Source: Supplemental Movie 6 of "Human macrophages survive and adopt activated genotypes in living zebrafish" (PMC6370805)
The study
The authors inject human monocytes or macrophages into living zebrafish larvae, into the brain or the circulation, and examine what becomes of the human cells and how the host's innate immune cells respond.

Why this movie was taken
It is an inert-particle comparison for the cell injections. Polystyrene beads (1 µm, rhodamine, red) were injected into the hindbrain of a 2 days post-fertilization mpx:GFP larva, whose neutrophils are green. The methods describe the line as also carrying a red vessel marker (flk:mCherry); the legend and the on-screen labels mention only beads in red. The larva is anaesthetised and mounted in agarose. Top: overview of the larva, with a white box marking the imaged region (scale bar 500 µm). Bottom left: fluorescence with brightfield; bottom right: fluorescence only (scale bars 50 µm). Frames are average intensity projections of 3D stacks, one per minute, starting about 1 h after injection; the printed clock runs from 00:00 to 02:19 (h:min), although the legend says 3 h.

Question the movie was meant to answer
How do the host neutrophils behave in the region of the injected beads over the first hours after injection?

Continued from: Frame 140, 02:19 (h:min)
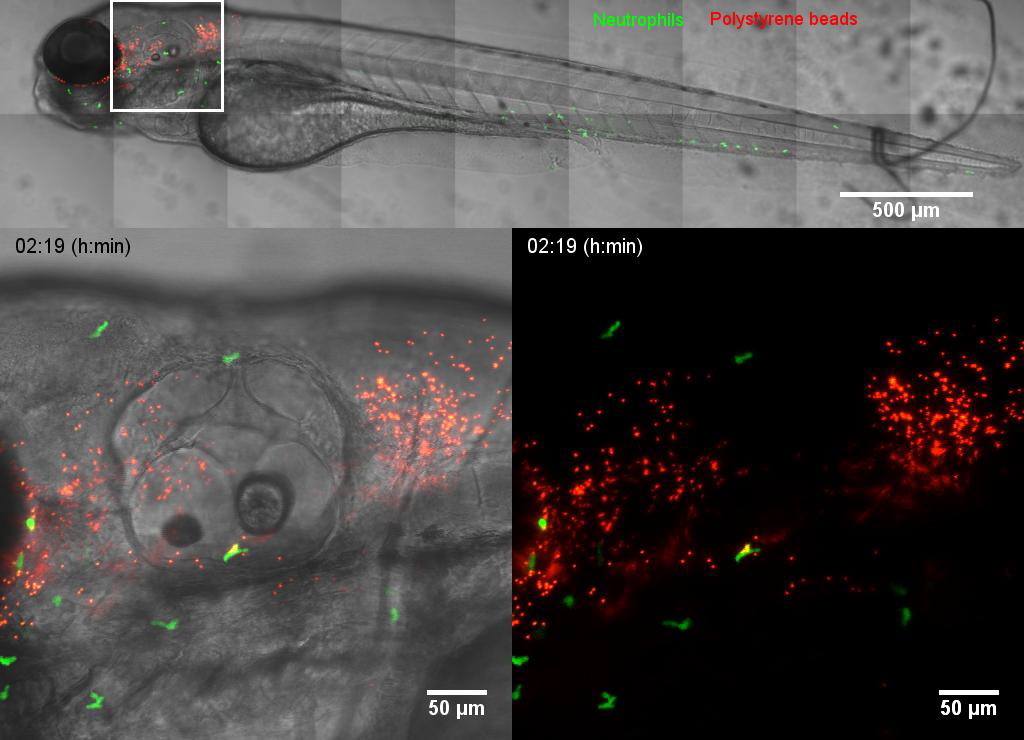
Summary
Neutrophils are motile phagocytes that steer by chemical cues and, in other zebrafish work, switch from exploratory patrol to dense swarms in damaged tissue (PMC7372224). Here they crawled through the tissue around the ear without massing on the polystyrene. The median step was about 8 µm/min, pauses included, and cells on long runs reached 9 to 13 µm/min, stretching, bending and often reversing. At 00:00, about an hour after injection, 15 to 20 cells were dispersed. Over the movie they overlapped bead fields about as often as the area of those fields predicts. Behind the ear, the dense field held about two cells on average up to 00:33, about one until 02:03, and none in the last 16 minutes. Eye-side occupancy stayed near two to three and reached three to four at the end, without forming a cluster. Three cells grouped at the front of the ear at 01:27 and redistributed by 01:45, and one crossed the upper dense field between 01:50 and about 02:00. Visible neutrophils fell from about 18 to 13, through exit, depth or dimming. Beads probably offer weak or no stop signals, while injury may prime the patrol.

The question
Neutrophils near the beads mostly stay motile, visit and leave, with no sustained accumulation. The movie answers this clearly for behaviour in the imaged region: compare 00:00, 00:19, 01:09, 01:45 and 02:19. Occupancy of the dense field declined, the ear-front grouping dissolved, and the eye side gained only about one cell. In the study's second bead-injected larva (Supplemental Movie 5), neutrophils likewise overlapped bead fields no more often than area predicts.

It answers the cause only partly. These bead movies include no mock-injected or uninjected larva, so the effects of beads, injury and baseline patrol cannot be separated. The first hour is missing, so earlier recruitment could have been lost. Projection prevents proof of contact or uptake, including at the otic floor at 02:19. Two larvae cannot show how typical this is.

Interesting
1. The dense field behind the ear lost its visitors, from about two cells to none, while the eye-side field kept its own and gained slightly. Local tissue access, or a fading injury cue, rather than bead number, may set encounters. Confidence is low to moderate, since few cells were involved. Depth-resolved tracking with labelled brain boundaries, and beads placed at matched densities, would test this.

2. Neutrophils repeatedly followed the otic margin and floor and doubled back. The vesicle wall or surrounding matrix may guide them. The routes are visible, but guidance is a guess. Three-dimensional tracks could be compared with simulated random walks, then repeated with altered matrix or in larvae without beads.

3. Over 139 minutes the beads shifted about 5 to 8 µm headward, broadly together with the otoliths, which is slow tissue drift; those behind the ear also rose about 5 µm dorsally. No bright bead was seen travelling with a crawling neutrophil. This argues against large-scale carriage by any motile phagocyte, including unlabelled macrophages. Confidence is moderate for the absence of bulk transport but low for uptake, because stationary macrophages could hold beads, and dim beads or short carries could be missed. A macrophage reporter with single-bead tracking in unprojected stacks would separate these possibilities.

